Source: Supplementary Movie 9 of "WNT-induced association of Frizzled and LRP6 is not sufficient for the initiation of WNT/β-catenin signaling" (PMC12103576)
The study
The authors compare how different WNT ligands act on the receptor Frizzled 5 (FZD5) and the co-receptor LRP6, using energy-transfer assays, signalling readouts, RNA sequencing and single-molecule imaging in live cells.

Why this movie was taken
It belongs to a set filmed untreated and at early and late times after WNT-3A or WNT-16B. This is the late WNT-16B condition (100 nM; 11-25 min after addition in the paper, 10-30 min in the movie legend). A live CHO-K1 cell transiently expresses both receptors at low density: SNAP-FZD5 labelled with SiR-647 (magenta) and Halo-LRP6 labelled with R110 (green). Overlapping signals appear white. Single panel, two-colour TIRF microscopy, 37 °C. Acquisition was 400 frames, one every 33 ms; this file has 100 frames, and whether it is an excerpt or subsampled is not stated. Legend says playback in real time; no printed clock. Scale bar 10 µm.

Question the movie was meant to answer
How are FZD5 and LRP6 molecules distributed, how do they move, and do they associate, late after WNT-16B addition?

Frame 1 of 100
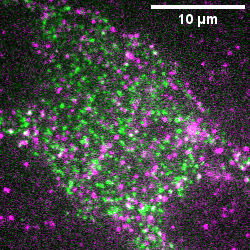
FZD5 and LRP6 are the two surface receptors for WNT/β-catenin signalling. FZD5 is a seven-pass protein whose extracellular cysteine-rich domain grips the WNT lipid, and LRP6 is a single-pass co-receptor. In the standard model, a WNT such as WNT-3A bridges the two; Dishevelled and Axin then gather beneath them, LRP6 is phosphorylated, and β-catenin escapes destruction. The movie asks whether WNT-16B, late after addition, leaves the receptors paired, clustered or moving independently. TIRF shows only the membrane against the glass, where each spot is one receptor or a few.

Both receptors populate this cell's basal membrane, at about one spot of each per µm², mostly as separate puncta. Roughly three in ten FZD5 spots lie within 0.25 µm of an LRP6 spot, but at this density unrelated spots would already give about two in ten. Most coincidences are therefore expected by chance, and only sustained joint residence or movement would support a complex. Several coincidences sit near the lower and lateral margins, where LRP6 also forms denser groups. A broad FZD5-rich patch near one edge may be a cluster, an endocytic or secretory compartment close to the membrane, or a membrane fold. SiR-647 spots beyond the cell are probably dye stuck to glass, so some apparent FZD5 under the cell may be too.

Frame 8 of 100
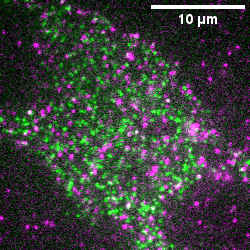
FZD5 and LRP6 spots largely keep their places over this interval, and the two receptors stay mostly apart. If these frames are consecutive, about 0.23 s has passed. About half of the FZD5 and LRP6 spots still have a spot of their own kind within 0.2 µm, where chance would give about one in ten. Dye fixed to the glass is found again no more often, so much of the apparent turnover is blinking, bleaching and noise, not receptors moving off. Some spots do shift, and a receptor diffusing at 0.1 µm²/s would wander roughly 0.3 µm in this time. Fast molecules blur and are undercounted, so the size of the mobile pool is uncertain.

Across the cell, FZD5–LRP6 overlap is now no higher than chance. A few coincidences persist, including one in the lateral process and one near the lower margin. They barely move, so the receptors may share a trap such as a clathrin-coated pit, or be bound together; stillness cannot separate these.

The FZD5-rich patch stays in place, which favours a confined structure over a passing cluster. Several SiR-647 spots outside the cell are fixed, supporting stuck dye, but others vanish, probably by bleaching or detaching.

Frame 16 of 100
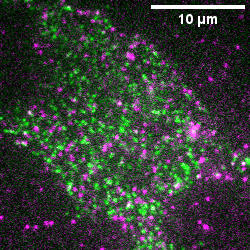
FZD5 and LRP6 are each split between spots that wander and spots that stay fixed, and the fixed share is large. If frames are consecutive, another 0.26 s has passed, about half a second since the start. At 0.1 µm²/s, a free receptor would wander roughly 0.45 µm in that half second, yet about half the positions seen at the start of this interval are still occupied, several times more than chance. The coincidences in the lateral process and near the lower margin, including one beside a dense LRP6 group, stay in place throughout. That is too long for two freely diffusing receptors crossing by chance, so both are probably held at the same site. At the lower-left margin, FZD5 now joins a stationary LRP6 spot, flickering as it does so. No pair clearly travels together, so a mobile FZD5–LRP6 complex still lacks support.

FZD5 signal at its own assemblies also fluctuates. One compact group in the lower cell body shrinks to a small spot, consistent with molecules diffusing out, bleaching or blinking, or a vesicle leaving the TIRF field. LRP6 does not accumulate there. The FZD5-rich patch near the edge persists, so this loss is local.

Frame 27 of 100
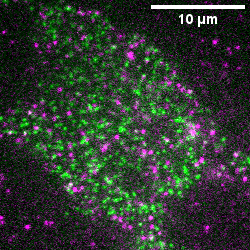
The cell keeps many membrane sites where receptors linger, while individual FZD5 and LRP6 signals at those sites come and go. If frames are consecutive, another 0.36 s has passed. In the cell centre, two coincident FZD5–LRP6 spots stay fixed throughout, as does one at the lower-left margin, where FZD5 is now steady; this again suggests trapping or binding more than chance crossing. Near the lower margin, a stationary LRP6 spot gains FZD5 for a little over 0.1 s, then returns mostly to LRP6. This fits a short visit to a confined site or a blinking dye, though chance passage remains possible.

Other coincidences dissolve: several along the lower margin weaken, and one beside the lateral process is left with LRP6 only. FZD5 probably departed, or its dye bleached. Several FZD5-only and LRP6-only spots are equally immobile, so confinement does not require the partner receptor and cannot be read as WNT-16B-bridged pairing. The FZD5 group in the lower cell body that had shrunk brightens again in the same place, which fits blinking or refilling of a fixed site better than loss of a vesicle.

The FZD5-rich patch holds its place. LRP6 signal there is only slightly above the surrounding membrane, so FZD5 still dominates it.

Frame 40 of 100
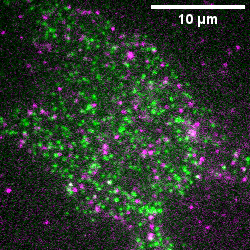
FZD5 and LRP6 stay together at a few fixed membrane sites for tenths of a second, but these overlaps also end, and not with both signals at once. If frames are consecutive, 0.43 s has passed. Near the lower margin, the stationary LRP6 spot that FZD5 visited briefly before gains it again early in the interval and keeps it for about 0.3 s, longer than a free receptor would probably take to cross the spot. FZD5 therefore appears to have been captured there, by LRP6 itself or by a shared structure such as a coated pit or scaffold, although a dye that blinks on a receptor already there would look similar.

The two fixed central coincidences end differently. In one, FZD5 disappears within a single frame while LRP6 stays; in the other, LRP6 strengthens and then fades first, leaving FZD5. Separate losses like these argue against joint internalisation and fit unbinding, bleaching or blinking of one label at a time. Several SiR-647 spots on bare glass also vanish, showing how often dye alone goes dark.

The lower-left coincidence and the FZD5-rich patch persist.

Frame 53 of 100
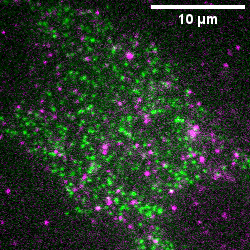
FZD5 is lost from several fixed sites where LRP6 stays behind. If frames are consecutive, another 0.43 s has passed. At the lower-left margin, FZD5 vanishes within one frame after roughly 1 s beside a fixed LRP6 spot. In the lateral process it vanishes about 0.1 s into the interval, leaving LRP6 alone. At the lower-margin capture site it lasts about another 0.23 s, then goes within about 0.07 s, ending a stay of roughly half a second. A right-margin site also loses FZD5 while its LRP6 flickers but remains. LRP6 staying in place argues against internalisation of the whole site. FZD5 may have unbound, but SiR-647 fades faster than R110 in this movie, so bleaching or blinking would give the same order.

Near the lower right margin the reverse happens: FZD5 appears abruptly at an LRP6 spot already in place, and holds still.

An FZD5-only doublet in the cell body dims, recovers and stays fixed without LRP6, again showing confinement without the co-receptor. In the cell centre, an LRP6-labelled line roughly 1 µm long grows out from a fixed LRP6 spot within about 0.2 s, as a tubule extending beside the membrane or tilting into the TIRF field would. The FZD5-rich patch persists.

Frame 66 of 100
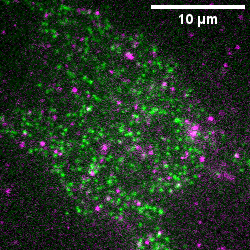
FZD5 reappears in the lateral process at a site where LRP6 had stayed alone. If frames are consecutive, 0.43 s has passed. The FZD5 signal returns within one frame after about 0.5 s dark, within 0.05 µm of where it was and at similar brightness. A dye blinking on a receptor that never left explains this more simply than departure and recapture, so a dark site need not be an empty one.

Near the lower right margin, FZD5 vanishes within a single frame after about a quarter of a second, while LRP6 keeps its place; only one label is lost, so the site itself was not taken in. In the left centre, FZD5 appears late at an LRP6 spot that was already fixed there, and the overlap has lasted about 0.1 s, too briefly to call capture. Conversely, a lower-margin site loses its weak LRP6 signal and becomes FZD5 only. Receptor labels therefore turn over at fixed sites without building into growing joint assemblies.

The FZD5-only doublet reduces to one spot, consistent with one molecule bleaching, blinking or leaving. The edge patch persists and remains FZD5-dominated.

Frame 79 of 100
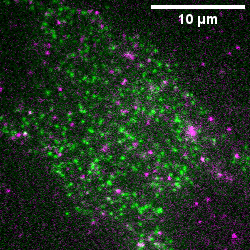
FZD5 and LRP6 can part in either order at confined sites, so neither label consistently outlasts the other. If frames are consecutive, another 0.43 s has passed. At the left-centre site, LRP6 disappears within about 0.1 s after an overlap of about 0.2 s, and FZD5 lingers for a further 0.15 s or so before it goes too. That fits a short encounter, or two dyes going dark one after the other. At the edge of the dense LRP6 group lower in the cell body, FZD5 disappears within about 0.1 s while the group holds its place, so FZD5 probably left or bleached and the site itself was not internalised.

The coincidence in the lateral process behaves differently. It holds both receptors in place for the whole interval, about 0.7 s since FZD5 came back, consistent with binding or a shared trap. The right-margin site becomes mainly FZD5, and the edge patch persists. In the cell centre, the LRP6-labelled line re-forms beside the same fixed LRP6 spot.

New SiR-647 spots also appear on bare glass, so dye landing or blinking could mimic some FZD5 arrivals. No pair clearly moves together, leaving a mobile complex unsupported.

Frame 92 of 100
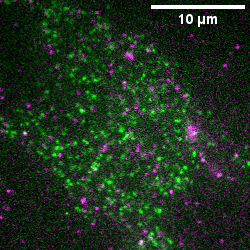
FZD5 holds still at sites without LRP6 while its signal flickers. If frames are consecutive, another 0.43 s has passed. Two FZD5-only spots in the lower cell body keep their places with dips of one to a few frames, and the brighter one dims again in the last frame. Repeated dips and recoveries at one position fit dye blinking on a confined receptor better than release, and need no co-receptor.

The lateral-process and bottom-margin coincidences stay fixed throughout. The lateral one has now held for about 1.1 s since FZD5 came back, making chance overlap unlikely, although a shared pit or scaffold would look the same as a bound pair. Elsewhere in the process, an FZD5 spot that had stayed fixed since the start goes out within about 0.1 s, by bleaching or departure.

In the cell centre, the LRP6-labelled line changes direction, ending nearly across its earlier course, with weak FZD5 overlap for about 0.13 s. A line that swings is probably a moving tubule or carrier near the membrane and not a fixed fold. The dense lower LRP6 group thins into separate spots, through dispersal or R110 bleaching. A bright FZD5 spot appears suddenly at the lower-left edge, but dye landing could explain it.

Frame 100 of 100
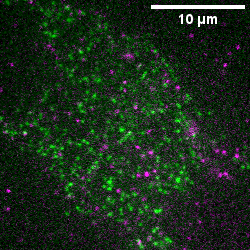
FZD5 relights at fixed sites in the lower cell body without visible LRP6, again separating receptor confinement from FZD5–LRP6 pairing. If frames are consecutive, 0.26 s has passed. The brighter FZD5-only spot, dimmed at the end of the last interval, is back at once in the same place beside its fixed neighbour, so a blinking dye is likelier than a new receptor arriving. Just above, two FZD5-only spots flank a faint hazy area. One persists from before, and the other relights where FZD5 had been seen earlier, so neither is a joint assembly that lost its LRP6.

The FZD5-rich edge patch loses about a third of its signal within roughly 0.1 s. LRP6 there dips as well and the whole cell dims slightly, so the patch probably moved partly out of the TIRF field; bleaching would be slower. The lower-left FZD5 spot vanishes within about 0.1 s, so its stay was brief. The central LRP6 line keeps its new direction.

The lateral-process coincidence remains, about 1.4 s after FZD5 came back, and the bottom-margin one keeps both receptors. Overall, late after WNT-16B, this cell shows mostly separate receptors, many of them slow or fixed, with a few lasting overlaps.

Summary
FZD5 and LRP6 are WNT co-receptors; signalling is thought to begin when a WNT brings them together and Dishevelled and Axin assemble beneath. Late after WNT-16B, both occupy this cell's basal membrane mostly as separate spots. If frames are consecutive, the movie spans about 3.3 s, or about 13 s if the full acquisition was evenly subsampled.

Many receptors are slow: over each interval of a quarter to half a second, roughly a third to a half of the positions stay occupied, against about one in ten by chance. Around 1 s, FZD5 joins a stationary LRP6 spot near the lower margin, leaving by about 1.6 s. Other fixed overlaps end when one label disappears, more often FZD5 than LRP6. One in the lateral process shows both receptors for most of the movie, with one dark gap of about 0.5 s in FZD5.

By the end, FZD5 spots have fallen by more than half and the edge patch is fainter, while LRP6 has lost about a third. SiR-647 spots on bare glass fall at least as much as those in the cell, so bleaching can explain the FZD5 loss and internalisation need not be invoked. Fewer visible FZD5 molecules also means fewer detectable overlaps.

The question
The movie answers partly. Distribution is clear: frames 1 and 16 show mostly separate FZD5 and LRP6 across the membrane, with bright LRP6 groups toward the lower margin. Motion is mixed: among spots that can be followed for 0.3 s or more, which favours slow ones, FZD5 spends about 60% and LRP6 about 45% of the time nearly immobile (below 0.02 µm²/s). Association is slight: about 25% of FZD5 spots overlap LRP6, against 20% expected by chance. Seven overlaps last 0.8 s or more where about one is expected, all of them nearly stationary, and no clearly co-moving pair was found, although such pairs would often be missed. Binding and shared traps remain unseparated.

The paper's late WNT-3A movie looks very different: about 53% overlap against 9% by chance, in bright, fixed, two-receptor assemblies. Its untreated movie shows 12% against 11%. With one cell each this is only suggestive, but late WNT-16B resembles the untreated cell far more than WNT-3A, and the small excess here cannot be attributed to WNT-16B. In another live-cell assay Wnt16 bound Frizzleds more weakly overall than Wnt3a or Wnt5a (PMC12153800). Receptor identities follow this movie's legend; the companion tracking movies draw the two receptors in the opposite colours, so one assignment is reversed.

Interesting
FZD5 often stays fixed without visible LRP6, as in the lower cell body, where the same sites flicker off and relight (frames 79–100). Coated pits or scaffolds might trap it independently. Confidence is moderate, because glass-bound dye looks and blinks similarly. Imaging clathrin light chain alongside, with SNAP-negative cells as a dye control, would test this.

The lateral-process site keeps LRP6 throughout. FZD5 is there in frames 16 and 40, dark in frame 53, and back at the same position from frame 58 to the end. One immobile pair with a blinking SiR dye is the simplest reading; a reusable docking site is the alternative. About half of all fixed FZD5 spots that go dark, in the cell or on glass, are followed by a spot at the same place within 0.5 s. Confidence in blinking is moderate. Photostable labels, or a second FZD5 dye, would help.

LRP6 forms a short line in the central cell. It grows from a fixed spot before frame 53, re-forms by frame 79, and lies nearly across its earlier direction in frames 92 and 100. That favours a moving tubule or carrier over a fixed membrane fold. Confidence is good that it moves and low on what it is. A membrane dye with recycling-endosome and microtubule markers would test this.

